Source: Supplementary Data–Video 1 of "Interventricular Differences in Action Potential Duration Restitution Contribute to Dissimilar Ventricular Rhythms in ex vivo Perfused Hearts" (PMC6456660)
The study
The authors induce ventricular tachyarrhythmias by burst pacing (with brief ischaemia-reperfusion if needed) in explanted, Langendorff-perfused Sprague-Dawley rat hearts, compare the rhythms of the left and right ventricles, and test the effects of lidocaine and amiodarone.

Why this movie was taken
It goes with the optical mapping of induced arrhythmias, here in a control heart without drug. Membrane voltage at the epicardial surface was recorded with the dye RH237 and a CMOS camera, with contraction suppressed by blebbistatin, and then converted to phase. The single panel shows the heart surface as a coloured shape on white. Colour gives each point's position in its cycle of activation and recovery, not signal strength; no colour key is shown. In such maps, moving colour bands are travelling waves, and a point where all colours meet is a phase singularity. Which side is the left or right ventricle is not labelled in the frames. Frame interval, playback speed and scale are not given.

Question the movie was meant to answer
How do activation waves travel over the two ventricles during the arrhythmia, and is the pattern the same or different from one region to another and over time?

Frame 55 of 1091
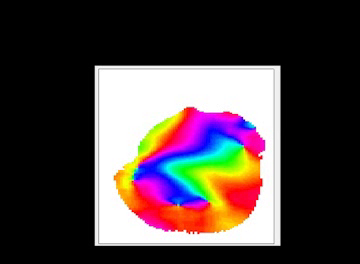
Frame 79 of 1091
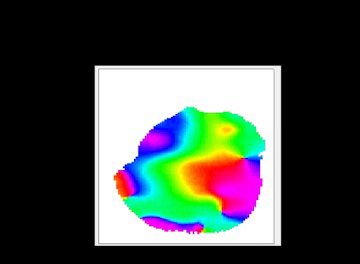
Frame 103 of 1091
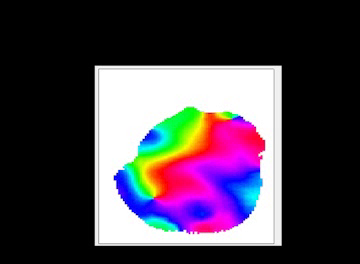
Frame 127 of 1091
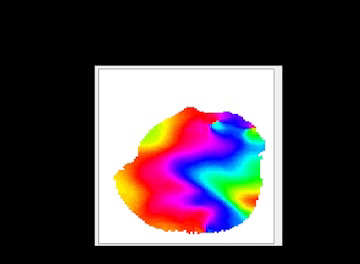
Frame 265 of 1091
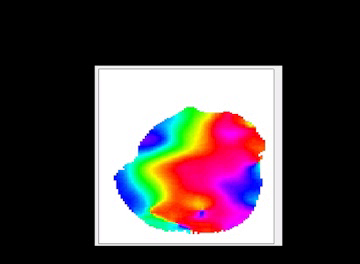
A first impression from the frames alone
Counted turns largely equal lifetime divided by the common cycle, so they are not independent evidence of re-entry. Seen, from the notes: episodes lasted about 46, 58, 36, 48 and 44 frames and were assigned roughly one to nearly two turns. At one cycle per 32 frames these lifetimes alone predict about 1.4, 1.8, 1.1, 1.5 and 1.4. Throughout, the flank keeps leading and the pace does not change when ends form or vanish. Established: in tissue oscillating at one frequency, any persistent phase defect, including the end of a line of block, appears to rotate once per cycle. Inference: these ends may be passive wakes of a flank-led rhythm meeting late muscle, rather than brief drivers. This would make the arrhythmia closer to an organised tachycardia with local break-up than to multiple-rotor fibrillation.

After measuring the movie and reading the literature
Counting turns cannot prove these waves drive
In one movie of a rat-heart arrhythmia, whirl-like wave ends near one edge turn about once per shared beat for as long as they last, so counting their turns cannot show whether they drive the rhythm or only follow it.

What cannot be settled comes first: phase colours without voltage, from one view of one heart, cannot show which region drives the others. No other movie exists.

The first reader proposed that wave ends at the upper far margin were credited with turns that merely restate their lifetime, and that they may be passive wakes of a flank-led rhythm.

The first half holds at this site. The surface beats about every 32 file frames, the front crossing left to right. One-handed wave ends recur at the upper-right margin (404 against 8 track-frames). In 11 of 11 tracks, turns lie within 0.25 of lifetime divided by the cycle (slope 0.97-0.98). Points without a wave end and phase-scrambled movies give similar slopes. This is largely true by construction: a whirl in tissue beating at one rate turns once per beat. At the lower border only 28 of 36 fit, turning more slowly. No track reached two turns; 'nearly two' requires joining fragments.

The second half is only partly supported. Flank and right keep their average pace, and the main flank site is not reset, though a second flank site shifted slightly at onsets (p 0.02, one of two such results in 16 tests). The reader's own refuting signs appear. Tissue just above the ends changes pace in 4 of 5 episodes. Activation passes in order round the end for about 1.5 to 2 turns in 5 of 5, which simple passive block models did not reproduce. Yet 4 of the 5 contain a step of 10.8-13.5 frames that looks like block, and the through-wave shares part of the loop. Secondary break-up (0.45) and brief entrained re-entry (0.4) are nearly level.

Nor is the flank shown to drive. It leads in phase, but its beat-to-beat jitter does not appear on the right (r 0.00, n 31) where a copied beat would give about 0.56 even with noise. The reverse correlation was not robust. Jitter may be mostly measurement noise.

The paper reports regular RV and disorganised LV activation here, without rotation analysis. Its Figure 6A shows similar optical rates on both sides, a slower RV electrogram, and side and drug labels that conflict. False singularities on block lines are established, and the same laboratory demands two rotations.

Conclusion: a sound, mostly known caution about counting turns; the passive explanation remains open.

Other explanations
1. Brief genuine local re-entry, entrained 1:1 (0.4). For: ordered loops in 5 of 5 episodes, smooth circular phase, changed local pace. Largest step in 489-523 is 7.5 frames. Against: no track reaches two turns, the cut-off in the same laboratory's rat studies; largest steps are 10.8-13.5 frames (0.34-0.42 cycle) in the other 4 episodes, compatible with block; the through-wave passes the top and left of the ring at the same cycle, so the loop is not independent evidence.
2. Smoothed line of block read as a rotor (part of the 0.45). For: those steps resemble the synthetic block's 6.9-11.7 frames rather than the rotor's 4.4. Against: activation order, which synthetic blocks did not reproduce. My blocks were kinematic and of one geometry.
3. Flank drives everything (0.15). For: it leads in phase. Against: flank-to-right interval jitter r 0.00, n 31; had the right copied the flank with timing noise of 1.5 frames, r would be about 0.56, 5th percentile 0.29, and the right is steadier than the flank. The reverse r 0.48 (right to next flank) was not robust across phase levels, median 0.26. By single phase level flank-to-right ranged -0.20 to 0.31, median 0.26. Jitter may be mostly measurement noise; a septal source or circuit through the unseen back fits equally.
4. Low-amplitude rim noise (0.15, overlapping). Amplitude is not shown; handedness 404:8, against 534-764:162-264 in surrogates, argues against it.

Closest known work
Nearest: PMC8494009 (passages opened): rabbit VT; nearly all singularities lie on phase defect lines, and no surface rotor completed a full turn though the rhythm was nearly periodic. Same: singularities at the edge of an organised tachycardia can mislead. Differs: here activation looks ordered round the end for over one turn, and turns are compared with lifetime/cycle.
PMC13705599 (passages opened): simulations and rat VF; block lines give spurious singularities, and a minimum-duration filter is no cure. Same caution; different test.
PMC7983010 (passages opened) and PMC7069398 (passages opened): same laboratory, rat VF; two rotations required. Baseline maxima 5.4-8 in PMC7983010; margin ends here do not reach two. PMC7069398 uses Granger causality, the direction test that voltage traces would allow.
PMC9486478: abstract opening only.
Left as new: only the measurement on this movie that turns equal lifetime/cycle at one margin site, with controls.

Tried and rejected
Repeated or spliced frames: none (smallest frame difference 2.8). Disc averages holding a wave end gave false cycle slips and a false fast period at the end site (25 v 33, p 0.04), so neighbouring sites were used. Interval jitter for direction: not robust across phase levels; frequency cross-correlation found no flank-to-right, flank-to-centre or flank-to-below lag above its limit, only centre-right at lag 0 (0.37, at its limit). My earlier statement that no shift passed the 83rd percentile applied to one flank site only; a second flank site reached the 99th and the centre the 99th. Synthetic rotor and block were kinematic, not ionic. Phase-defect and Granger analyses need voltage traces and were not run.

